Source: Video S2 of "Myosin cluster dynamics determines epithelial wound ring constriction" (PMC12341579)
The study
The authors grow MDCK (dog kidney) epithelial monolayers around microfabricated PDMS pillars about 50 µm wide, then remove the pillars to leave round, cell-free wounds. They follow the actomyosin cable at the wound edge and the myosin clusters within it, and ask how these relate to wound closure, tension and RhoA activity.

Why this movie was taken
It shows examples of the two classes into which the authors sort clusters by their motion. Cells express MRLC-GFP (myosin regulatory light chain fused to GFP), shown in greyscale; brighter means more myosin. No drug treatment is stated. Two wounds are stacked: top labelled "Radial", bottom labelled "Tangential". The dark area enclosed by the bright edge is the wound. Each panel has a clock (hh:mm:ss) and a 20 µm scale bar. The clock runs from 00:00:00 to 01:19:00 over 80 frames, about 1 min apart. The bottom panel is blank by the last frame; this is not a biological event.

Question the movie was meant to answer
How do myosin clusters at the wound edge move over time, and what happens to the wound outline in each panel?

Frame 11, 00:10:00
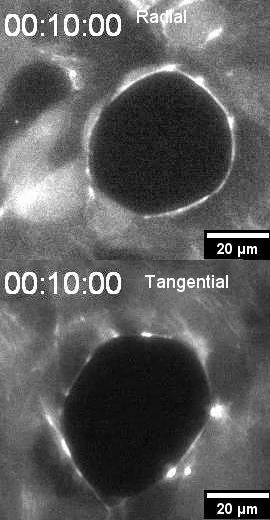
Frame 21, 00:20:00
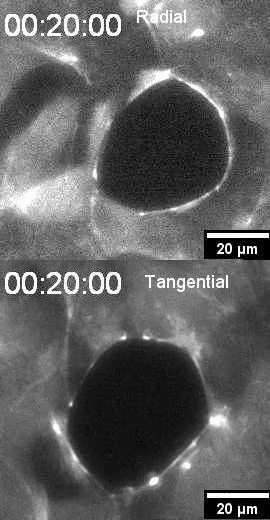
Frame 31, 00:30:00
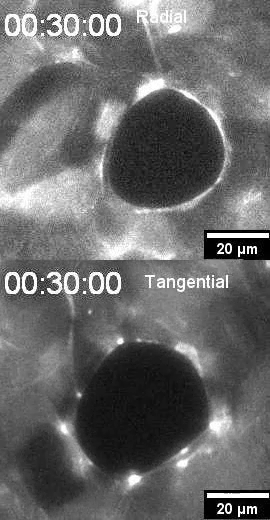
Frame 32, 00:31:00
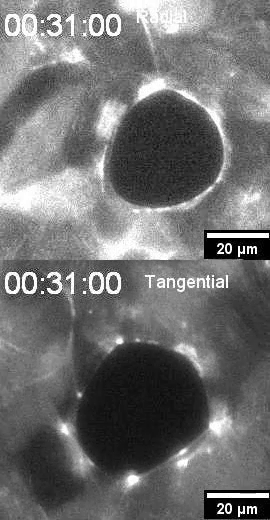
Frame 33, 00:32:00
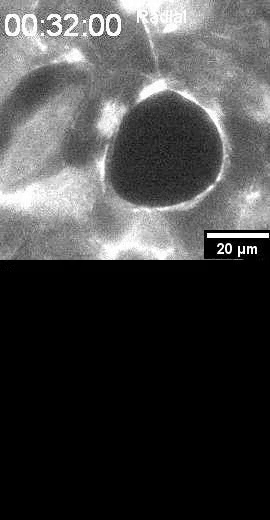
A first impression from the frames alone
The immobile cluster appears to sit behind the cable, which could explain why only its partner slides. One patch resolves into two spots in the first 10 min. The leader stays on the rim and slides about 18 µm in all. From about 18 min the trailing spot lies outside the thin rim line, by perhaps 2-3 µm, and hardly moves; a separate fainter spot is on the rim beside it. Cluster class could therefore depend on whether a cluster is coupled to the cable or anchored to a junction or adhesion (inference). The notes described the unequal motion but not this offset.

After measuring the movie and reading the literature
Stalled myosin spot sits behind the wound cable
In one closing hole in a cell sheet, two touching myosin spots separate: one slides along the edge cable while the other stalls about 2-4 µm behind it, near what may be a border between two cells, but being behind the cable does not by itself explain the stall.

What holds the stalled spot cannot be tested here: the movie has no junction, adhesion, actin or depth marker. The wider idea, that distance from the cable decides motion, came out against in the small test that could be run.

What is seen, in 1 wound and for 1 of 7 tracked spots, is this. At the lower right of the Tangential wound, two touching myosin spots, 2.4 µm apart in the first frame, separate. The leader slides 18 µm down the edge. The trailing one moves with it for 3.6 µm over 8 min, then only 0.5 µm in the next 7. They end about 19 µm apart, far more than panel drift.

The offset is real. Line profiles show a thin rim line and the trailing spot as separate peaks, usually 2.3-4.2 µm apart from frame 9. My first tracker was biased by saturation; with a sturdier one the trailing spot still lies further from the wound edge than the leader in all 28 frames measured, though by only 1.2-2.4 µm. It was there from the start, not from 18 min. A second strand runs from it behind the rim, and a fainter rim spot slides past it.

A dim-to-bright step beneath the trailing spot suggests a cell boundary. It stays about 4 µm away while the leader departs, but the fit is weak in several frames, and its deeper part did not follow the spot's early motion. Anchoring at a junction is a guess at about 45%.

Distance is not enough. The trailing spot moved at about 0.45 µm/min when as far out as when it later stalled. Three of six rim spots had windows at only 0.08-0.11 µm/min. In Video S3, the one other movie of three that could be tested, a slow cluster sits behind the rim beside a sliding one, but it stalls again after reaching the rim. There the sliding cluster, not the slow one, is brighter in the E-cadherin channel, which goes against the junction idea unless it is bleed-through.

The paper reports both classes side by side and clusters confined between junctions, and its Fig. S8 shows clusters flanking deformed junctions. It never measures distance from the cable. Discontinuous purse-strings tied to junctions and adhesions are known in MDCK extrusion (PMC7810754). What remains new is one measured pair and a caution: a still cluster may lie off the edge cable.

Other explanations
(1) Held by a focal adhesion or stress-fibre end: fuzzy tail and rearward strand are compatible; no marker; 25%. (2) Projection of a tilted cable: two resolved lines and a steady gap argue against it, the paper puts the cable 0.9-1 µm above the substrate and 0.5 µm thick, but there is no z-stack of this wound; 15%. (3) Chance variation between clusters, offset coincidental: 1 pair; 30%, overlapping with the others. (4) Tissue motion carries the leader: the corner blob drifts 5.9 µm but separation grows from 2.4 to about 19 µm; below 5%. (5) Saturation or compression: it did bias the early positions, but cannot make two separate peaks over about 20 frames; below 3%.

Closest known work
Nearest: PMC12341579 (source, opened): same clusters, same two classes, junction-limited motion; differs in having no measure of distance from the cable. PMC7810754 (passages opened): MDCK extrusion purse-strings are discontinuous, with cables linking junctions and focal adhesions, so anchored strands behind an edge are known; it does not follow sliding and stalled clusters. PMC4932180 (passages opened): still and rotating clusters in cytokinetic rings, which may coexist, explained by filament and motor parameters. PMC4309897 and PMC4510701: search abstracts only. Left as new: one measured pair in which the stalled member lies off the rim line from the start, and evidence that this offset does not by itself set the motion.

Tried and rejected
Scripts failed on a missing module and a wrong seed. A low mask threshold placed the edge too far inside the wound; redone in checks. A clipped two-Gaussian fit failed to converge after frame 2 and is discarded; splitting saturated pixels replaced it and cut the initial separation from 4.4 to 2.4 µm, so the early f1-7 values of checks (trailing 4.1 µm) are superseded by 3.1 µm. Brightness step: weak in f15-19 and f17 misplaced. Video S3: tracker jumps up to 2.5 µm; an independent peak search put the slow cluster 1.9-2.8 µm from the dark edge at f186-219 and 1.1-1.5 µm at f225-255, but at f177 it caught the other cluster. The offset there is therefore small and partly overlaps blur. Green signal is brighter on the sliding cluster (mostly 213-237 against 66-166), which goes against the stalled one being the junctional one there; red is saturated in most windows, so bleed-through is not excluded.

